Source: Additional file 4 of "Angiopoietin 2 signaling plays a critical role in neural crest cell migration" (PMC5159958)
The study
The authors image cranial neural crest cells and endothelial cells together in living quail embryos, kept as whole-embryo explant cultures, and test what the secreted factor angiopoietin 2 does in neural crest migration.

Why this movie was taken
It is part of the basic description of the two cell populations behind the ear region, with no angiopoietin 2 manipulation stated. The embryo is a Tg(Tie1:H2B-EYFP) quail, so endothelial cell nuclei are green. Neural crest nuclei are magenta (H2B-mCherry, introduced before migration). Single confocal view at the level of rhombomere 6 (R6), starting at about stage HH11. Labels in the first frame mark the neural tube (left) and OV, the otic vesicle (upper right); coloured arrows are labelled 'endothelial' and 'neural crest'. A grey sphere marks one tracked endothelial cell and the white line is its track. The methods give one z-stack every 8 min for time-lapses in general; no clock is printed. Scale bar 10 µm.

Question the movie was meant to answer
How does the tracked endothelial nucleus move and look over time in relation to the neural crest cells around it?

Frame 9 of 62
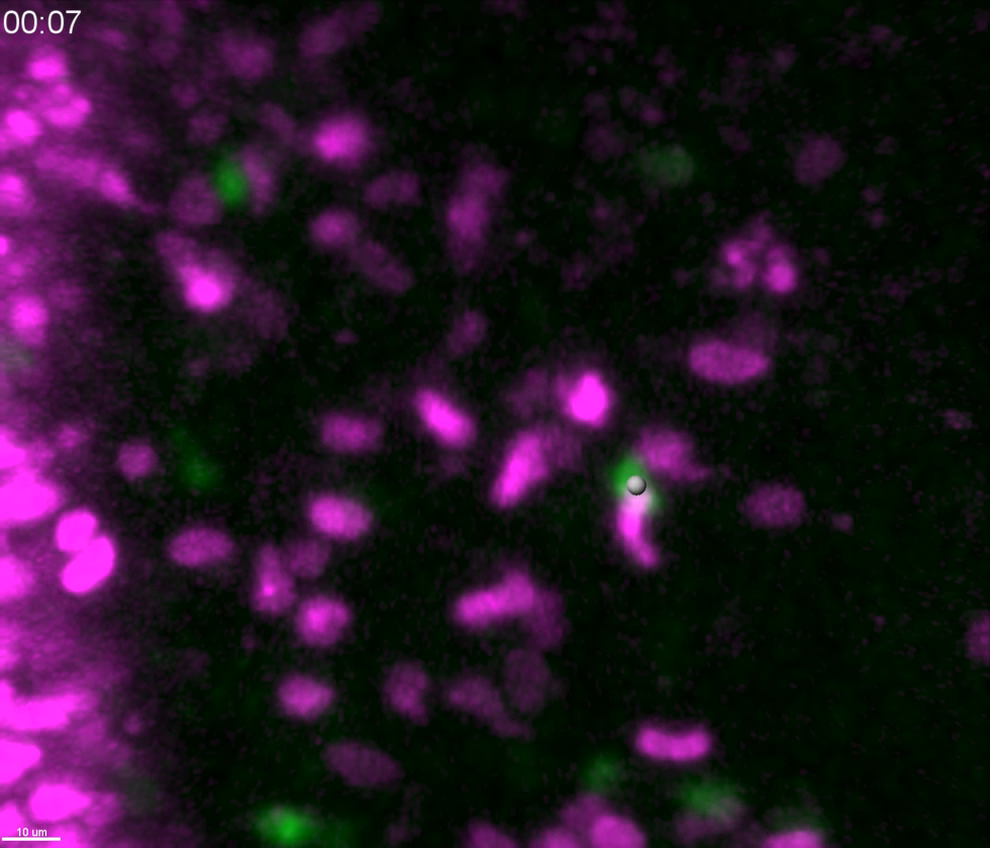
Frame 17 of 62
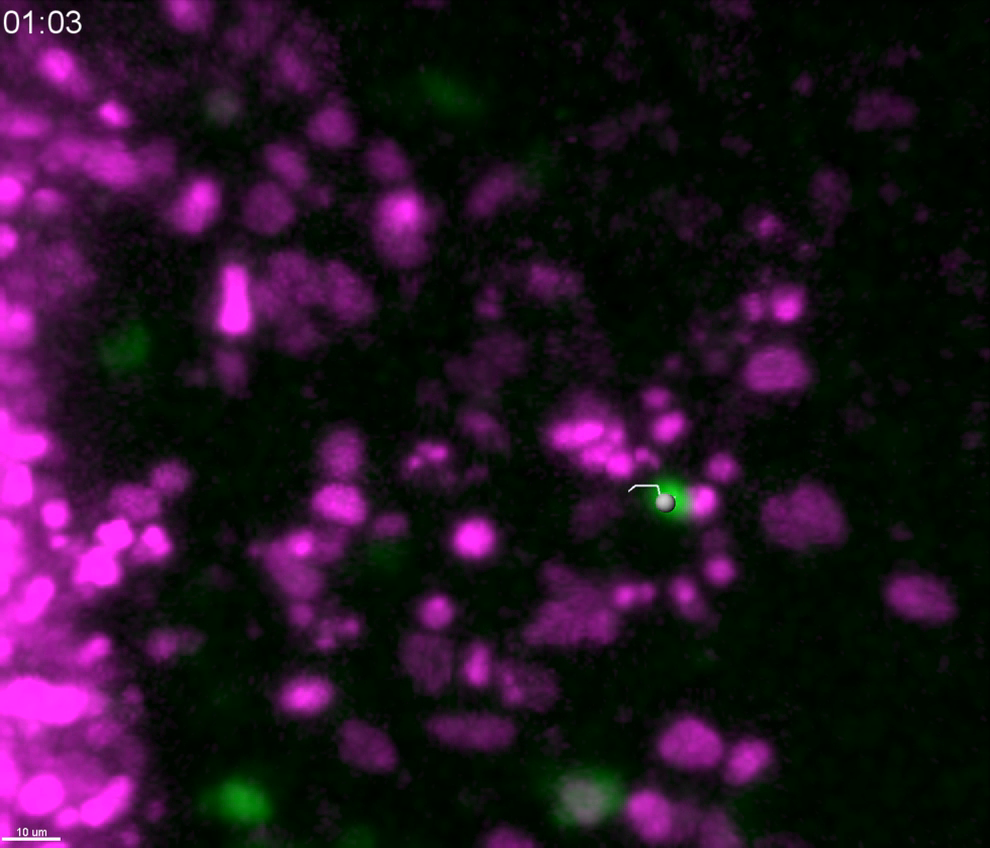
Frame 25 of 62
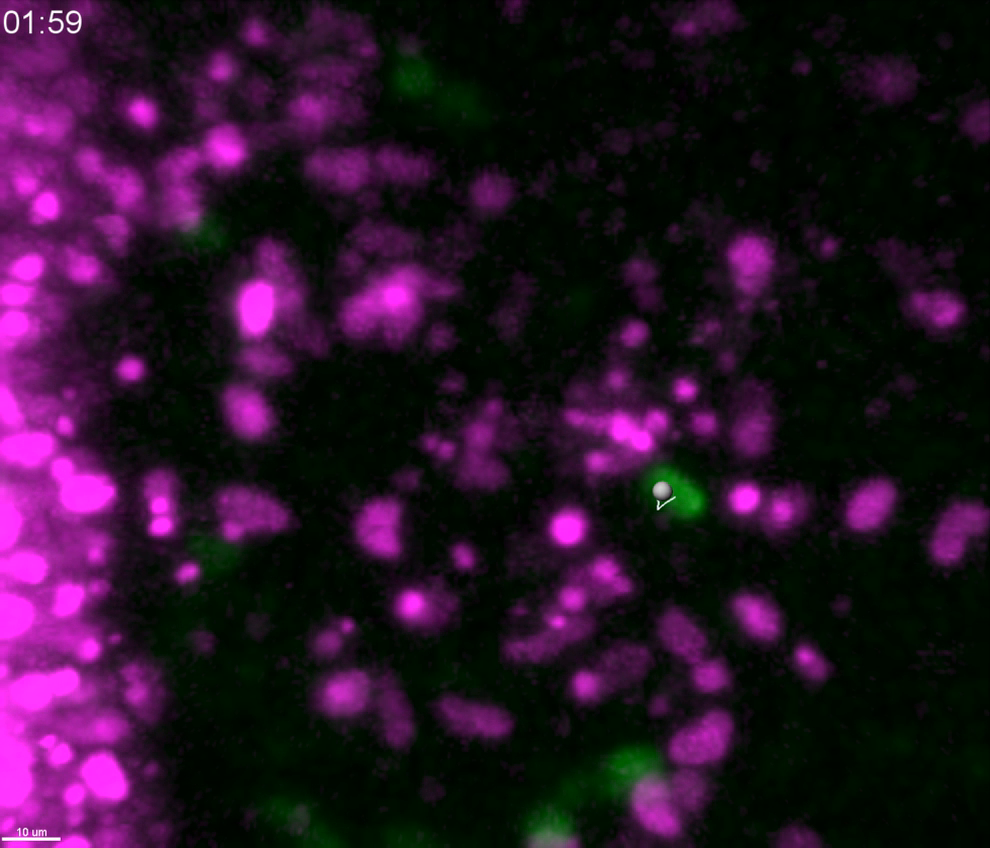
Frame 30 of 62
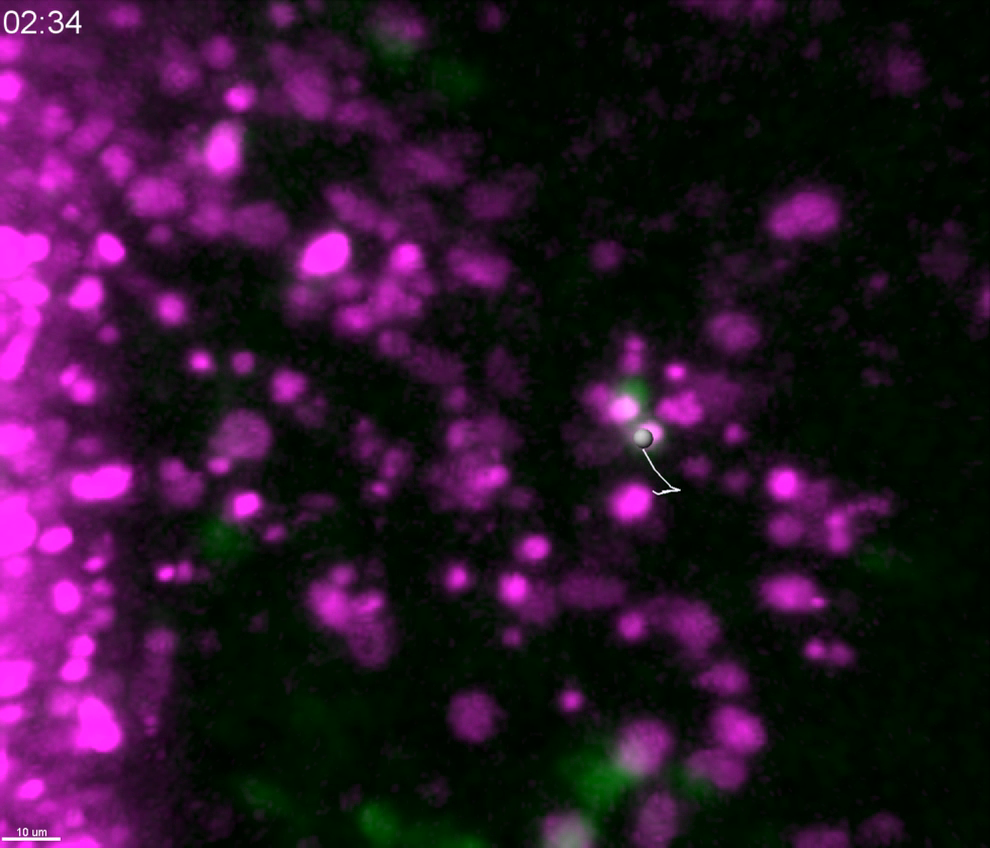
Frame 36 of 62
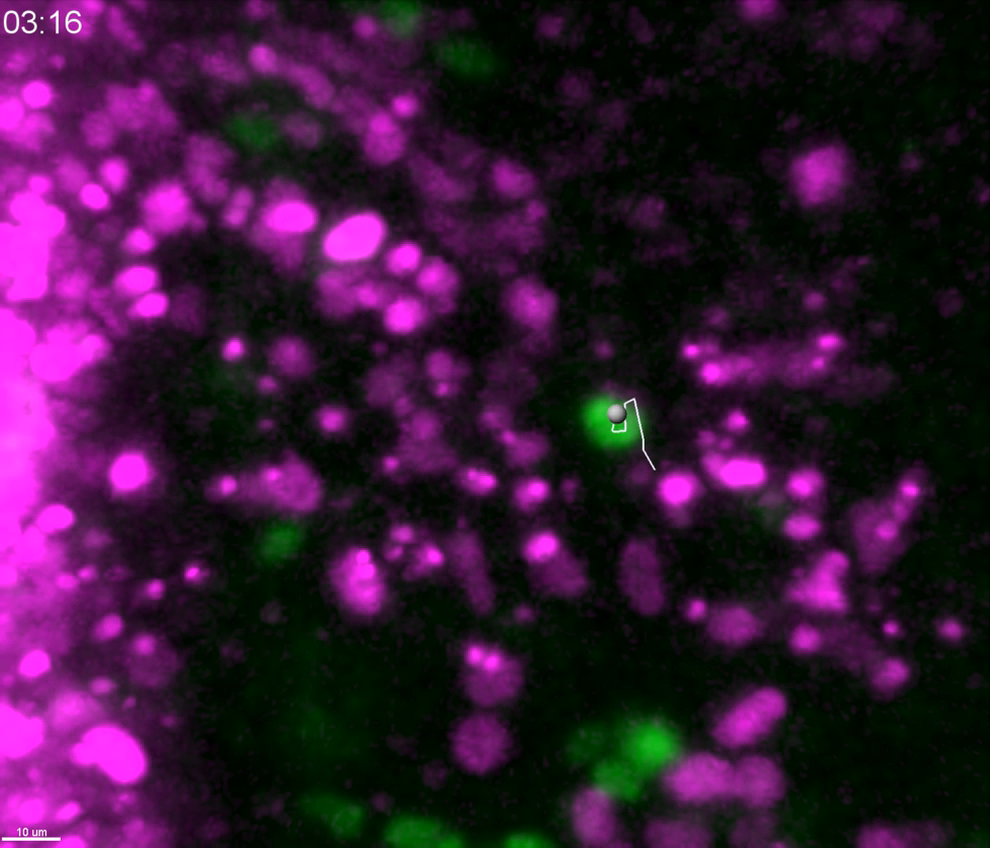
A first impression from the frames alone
Crest nuclei beside an intact endothelial cell break into clusters of small bright bodies. Seen: a crest nucleus against the tracked endothelial cell bends at 00:07 and becomes separate bodies within about 20 min. Other crest nuclei anteromedially, near the otic vesicle and near the tube become unequal round bodies, and such bodies grow more numerous later. The adjacent endothelial nucleus stays whole. Known: condensed, unequal chromatin bodies fit apoptosis better than mitosis. Inference: a crest-selective death or toxicity (reporter, electroporation, light) or local developmental death. The background does not mention death, and it could affect how crest-endothelial behaviour is read.

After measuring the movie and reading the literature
A few labelled crest nuclei break into pieces
In one living quail embryo, about three of some 45 labelled neural crest nuclei in view broke into small round bodies early in the film, as dying cells do, while the one tracked blood-vessel nucleus stayed whole; the cause of the break-up was not tested.

What is missing comes first: there is no death marker, no z-stack, and no unlabelled or unimaged embryo, so neither the kind of death nor its cause can be tested here.

What is seen is limited but real. In one embryo, at three sites among about 45 labelled crest nuclei, nuclei come apart early in the movie. One site was measured. A nucleus touching the tracked endothelial cell is compact at frame 8, stretched at frame 9, lobed by frame 10, in two groups at frame 12 and at least three separate bodies of about 2-3 um by frames 15-17. Two other sites were judged by eye. A fourth near the otic vesicle could be a division and is left out. The one tracked endothelial nucleus stays whole.

Unequal separating bodies fit apoptosis better than mitosis (established knowledge). Some measurements go the other way. Fragments at the measured site are dimmer at peak than their saturated parent. The lenient peak count per nucleus rises from 0.36 to 0.69 before a brightness step, but the strict scaled count is irregular and then flat after frame 32, and a blob count stays low while break-up is visible. The detectors also mark spots in intact nuclei. The watched events, not the counts, carry the claim.

Crest selectivity is not shown: at three in 45, no event among a few endothelial nuclei is unremarkable. A link to endothelial contact is not supported, since one site lies near the neural tube. Similar bodies appear in one other H2B-mCherry movie, by eye; the other three compare poorly with this one. Toxicity and normal death both remain possible.

One hand-picked ball and intact nucleus stay together for two stretches of about 28 and 35 min. Two large jumps break the track, and field-wide co-movement is weak (0.39 against 0.22), so uptake by crest cells is only a lead.

The paper does not mention death. Fig. 3c shows the bodies in this same movie, and Additional file 6 shows puncta in another, both without comment. The remaining figure images were not opened. The nearest paper opened already measures cranial crest apoptosis in fixed chick embryos. What is left as new is a live view of a few such events in post-otic quail crest, cause unknown: a modest note for readers of this movie. Cleaved caspase-3 in labelled, unlabelled and unimaged embryos would decide it.

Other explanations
1) Mitosis (about 5%): site 1 stretches at frame 9, but gives at least three unequal bodies. The otic-vesicle doublet could be a division and is not counted.
2) Whole nuclei cut at different depths, or overlapping nuclei (about 10%): bodies at site 1 separate over successive frames, which argues against it, but no z-data exist and nuclei overlap there.
3) Display scaling: mean brightness steps from 31.6 to 37.3 at frame 36. Sites 1-3 precede it. It may inflate the later raw trend; the strict scaled count is flat after frame 32.
4) Labelled vesicles or particles: could add to later bodies, but not to watched break-up.
5) Non-apoptotic death, such as necrosis or mitotic catastrophe: not separable from apoptosis here (about 5%).
6) Endothelial cell causing the death: not supported, untested.

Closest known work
Nearest paper opened: PMC4680872 (passages). It measures apoptosis of cranial crest in fixed chick embryos at about HH10, in controls and under high glucose. Same: apoptosis of cranial crest in a bird embryo. Differs: fixed, marker-based, treated, other species. Left as new: only a live sequence of nuclear break-up in r6-level quail crest, without a marker and with unknown cause. PMC7994390 (word search only): live imaging of chick caudal hindbrain crest; no match for apoptosis, cell death, phagocytosis or fragment. Not opened, abstract openings only: PMC2796634 (crest apoptosis in chick after influenza B), PMC2939056 (transgenic quail vessels), PMC5590996 (nuclear fragmentation in apoptotic MCF-7 cells). From memory, not found in searches 22 and 29 and untested: a zebrafish report of migratory crest cells phagocytosing dead cells.

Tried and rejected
Half-width debris filter: passed nearly all peaks, including spots in intact nuclei; counts not used. Small-blob count: flat through visible break-up; not used as evidence for the early event. Ring-occupancy and co-movement: kept as weak only. Full 11-step ball-nucleus track: cut to two stretches because of jumps. Otic-vesicle site: dropped from the count as a possible division or older debris. Crest selectivity and an endothelial cause: rejected as claims. DiI and Ang2-vector movies as negative controls: rejected because the label or scale differs. In the first version 'half the rise' before frame 36 was too high: it is about a third; and some listed 123-133 px2 objects were the grey marker sphere, now excluded.

